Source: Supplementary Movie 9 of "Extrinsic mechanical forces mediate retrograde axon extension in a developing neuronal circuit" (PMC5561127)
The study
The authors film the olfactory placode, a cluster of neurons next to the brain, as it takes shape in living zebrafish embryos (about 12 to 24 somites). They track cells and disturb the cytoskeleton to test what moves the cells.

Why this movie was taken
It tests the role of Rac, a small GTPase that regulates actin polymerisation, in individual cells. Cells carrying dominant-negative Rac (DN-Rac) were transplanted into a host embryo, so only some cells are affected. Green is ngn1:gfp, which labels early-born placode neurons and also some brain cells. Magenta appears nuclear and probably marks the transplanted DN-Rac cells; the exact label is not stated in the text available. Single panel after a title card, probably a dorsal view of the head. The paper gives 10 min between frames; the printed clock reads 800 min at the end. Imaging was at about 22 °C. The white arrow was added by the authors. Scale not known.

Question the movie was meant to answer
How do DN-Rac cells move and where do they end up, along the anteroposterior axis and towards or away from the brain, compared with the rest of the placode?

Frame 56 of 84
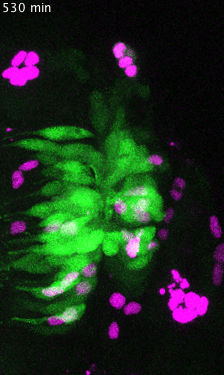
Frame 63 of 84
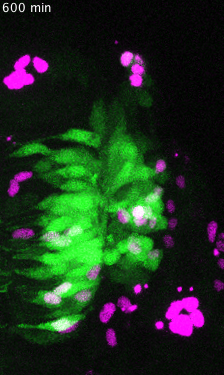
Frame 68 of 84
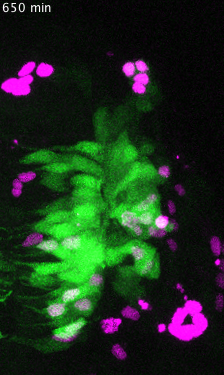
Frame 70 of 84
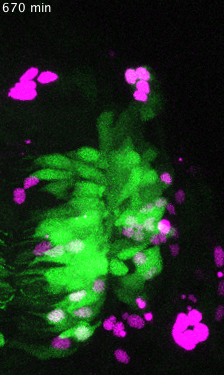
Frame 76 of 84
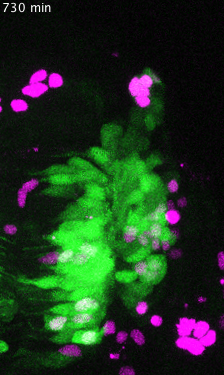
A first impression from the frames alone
A bright body tours the placode and then parks as a smooth sphere. Frames: it appears at the rear group by 520 min, passes through the main placode by 600 min, reaches the outer edge by 650 min, hops forward and then stays there as a compact sphere for the last two hours. Inference: a phagocyte carrying donor debris fits the early phase, but the long stop is a separate puzzle: it may have released the debris or begun digesting it, or a motile donor cell may have died. A cell moving through the tissue could also disturb neighbouring neurons.

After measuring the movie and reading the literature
Piece of a donor-cell clump carried through placode
In one zebrafish embryo a bright, lumpy piece of a fragmenting clump of transplanted cells enters the developing nose, moves jerkily across it for almost three hours while rounding into a smooth ball, and parks at its edge, perhaps as the meal of a scavenging cell that cannot be seen.

One body in one embryo makes this tour, and what carries it cannot be seen. The movie lacks membrane, phagocyte, crest and death labels, so the cause is inferred.

The event itself is real and starts one step earlier than first reported. A very bright clump of donor cells lies behind and to the side of the olfactory placode. By 500 min its upper part is lobed and surrounded by fragments. At 510 min a bright streak points from there to the rear group of neurons. At 520 min a lumpy body lies over that group and the clump has lost the lobe. Area balances only loosely.

Over 160 min the body travels about 54 µm with 5 of 16 steps above 5 µm. The two donor nuclei tracked throughout travel 17 and 24 µm. Over the shorter span 62-71 the body beats 5 of 6 nuclei, not all. It hops 6.7 µm forward at 670-680 min while the field is still, then for two hours moves no more and no less than its neighbours (7 of 7 nuclei span its value). The parking is therefore simply joining the tissue. The body rounds from lumps into a sphere.

Two smaller bodies, outside the placode, also become spheres. Both pass through a bright core with a dim crescent inside one round outline, as expected for debris spreading in a vacuole, though swelling of a dead body would look similar. This stage was not seen in the touring body.

I put phagocytic carriage at about 65%. Against it, the final sphere has the area of one normal nucleus, and some DN-Rac cells do travel tens of µm, so a whole donor cell that leaves, moves and then rounds up has about 20%. A dead piece pushed by neighbours has about 13%. No green rim was found around the parked body.

The paper does not describe the event in the passages read, Fig. 5, the legends, or Supplementary Figs 2, 3, 9 and 10. Supplementary Fig. 10 plots merged cell tracks without identities. Supplementary Fig. 2 shows caspase-3 signal just outside and posterior to a placode in a DMSO embryo, so death there need not be due to DN-Rac.

The nearest opened work shows epithelial uptake and pushing of mosaic dying cells in earlier zebrafish embryos. What remains new is a single time-resolved example at the olfactory placode. It would become interesting if a labelled carrier proved to be crest or placode rather than macrophage.

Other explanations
1. A whole donor cell leaves the clump, moves, then rounds up or dies (about 20%, raised). For: final sphere has the area of one normal nucleus; the streak may be a nucleus squeezed thin; the source says DN-Rac cells survive, and Supplementary Fig. 10 shows DN-Rac cells with tracks tens of µm long. Against: fragments at the origin, several lumps on arrival.

2. Dead piece pushed along by neighbouring cells and rounding by itself (about 13%). For: epithelial arms push dying cells in zebrafish blastulae; bodies 2 and 3 swell. Against: repeated large hops, one forward along the outer edge.

3. Drift, focus or splice artefact, or an unrelated cell entering from another depth (about 2%). Against: drift-corrected, present in every frame 54-84, streak links it to the clump.

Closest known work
Nearest opened: PMC13522565 (by keyword). Same: mosaic dying cells in zebrafish embryos are engulfed into phagosomes, and epithelial arms push and disperse them. Differs: blastula/gastrula, labelled phagocytes, no tour through a neuron cluster.

PMC4553390 (opened): larval spinal microglia engulf killed neurons, round up, 1.5-2.7 µm/min. Same: motile phagocyte. Differs: 3-day larva, labelled carrier. The body here averages only 0.34 µm/min on tour; the exit alone, about 1.3 µm/min over 20 min, approaches their speed.

PMC13250125 (opened): zebrafish microglial phagosomes fuse into one gastrosome. Differs: brain; no link shown here.

PMC11666240 (opened): mesenchymal cells, possibly crest, pass round this placode from 17 hpf; caspase-3-positive debris can touch it. No engulfment in passages read.

PMC10820749 (abstract only): handover of dying cells between glia.

A crest-phagocytosis paper recalled from memory was not found and is not evidence.

Left as new: one time-resolved example at the olfactory placode, with an unidentified carrier.

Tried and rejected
Stage drift as cause of the 670-680 min hop: rejected, 0 px at that step.
Unusual stillness after parking: not supported, within the range of 7 of 7 nuclei.
Faster than every neighbour: holds for 2 of 2 nuclei over frames 55-71 but only 5 of 6 over frames 62-71.
Green carrier or rim: none, 6 of 6 frames lateral to the parked body; earlier body-versus-ring comparison also gave nothing clear. No positive control for a carrier exists.
Do bodies 2 and 3 tour too? Body 2 moves at most 4.4 µm per step and does not cross the main placode; body 3 has one 6.2 µm step then slows to about 1 µm.
Intensity fall as digestion: untestable, clipped.
Exact mass balance with the clump: too loose to prove origin.
Disturbance of neighbours: not separable from divisions and normal rearrangement, no claim.
Transit in Movies 1, 3, 11, 15: none in sampled frames; Movie 15 has a compact bright dot in the brain without DN-Rac.

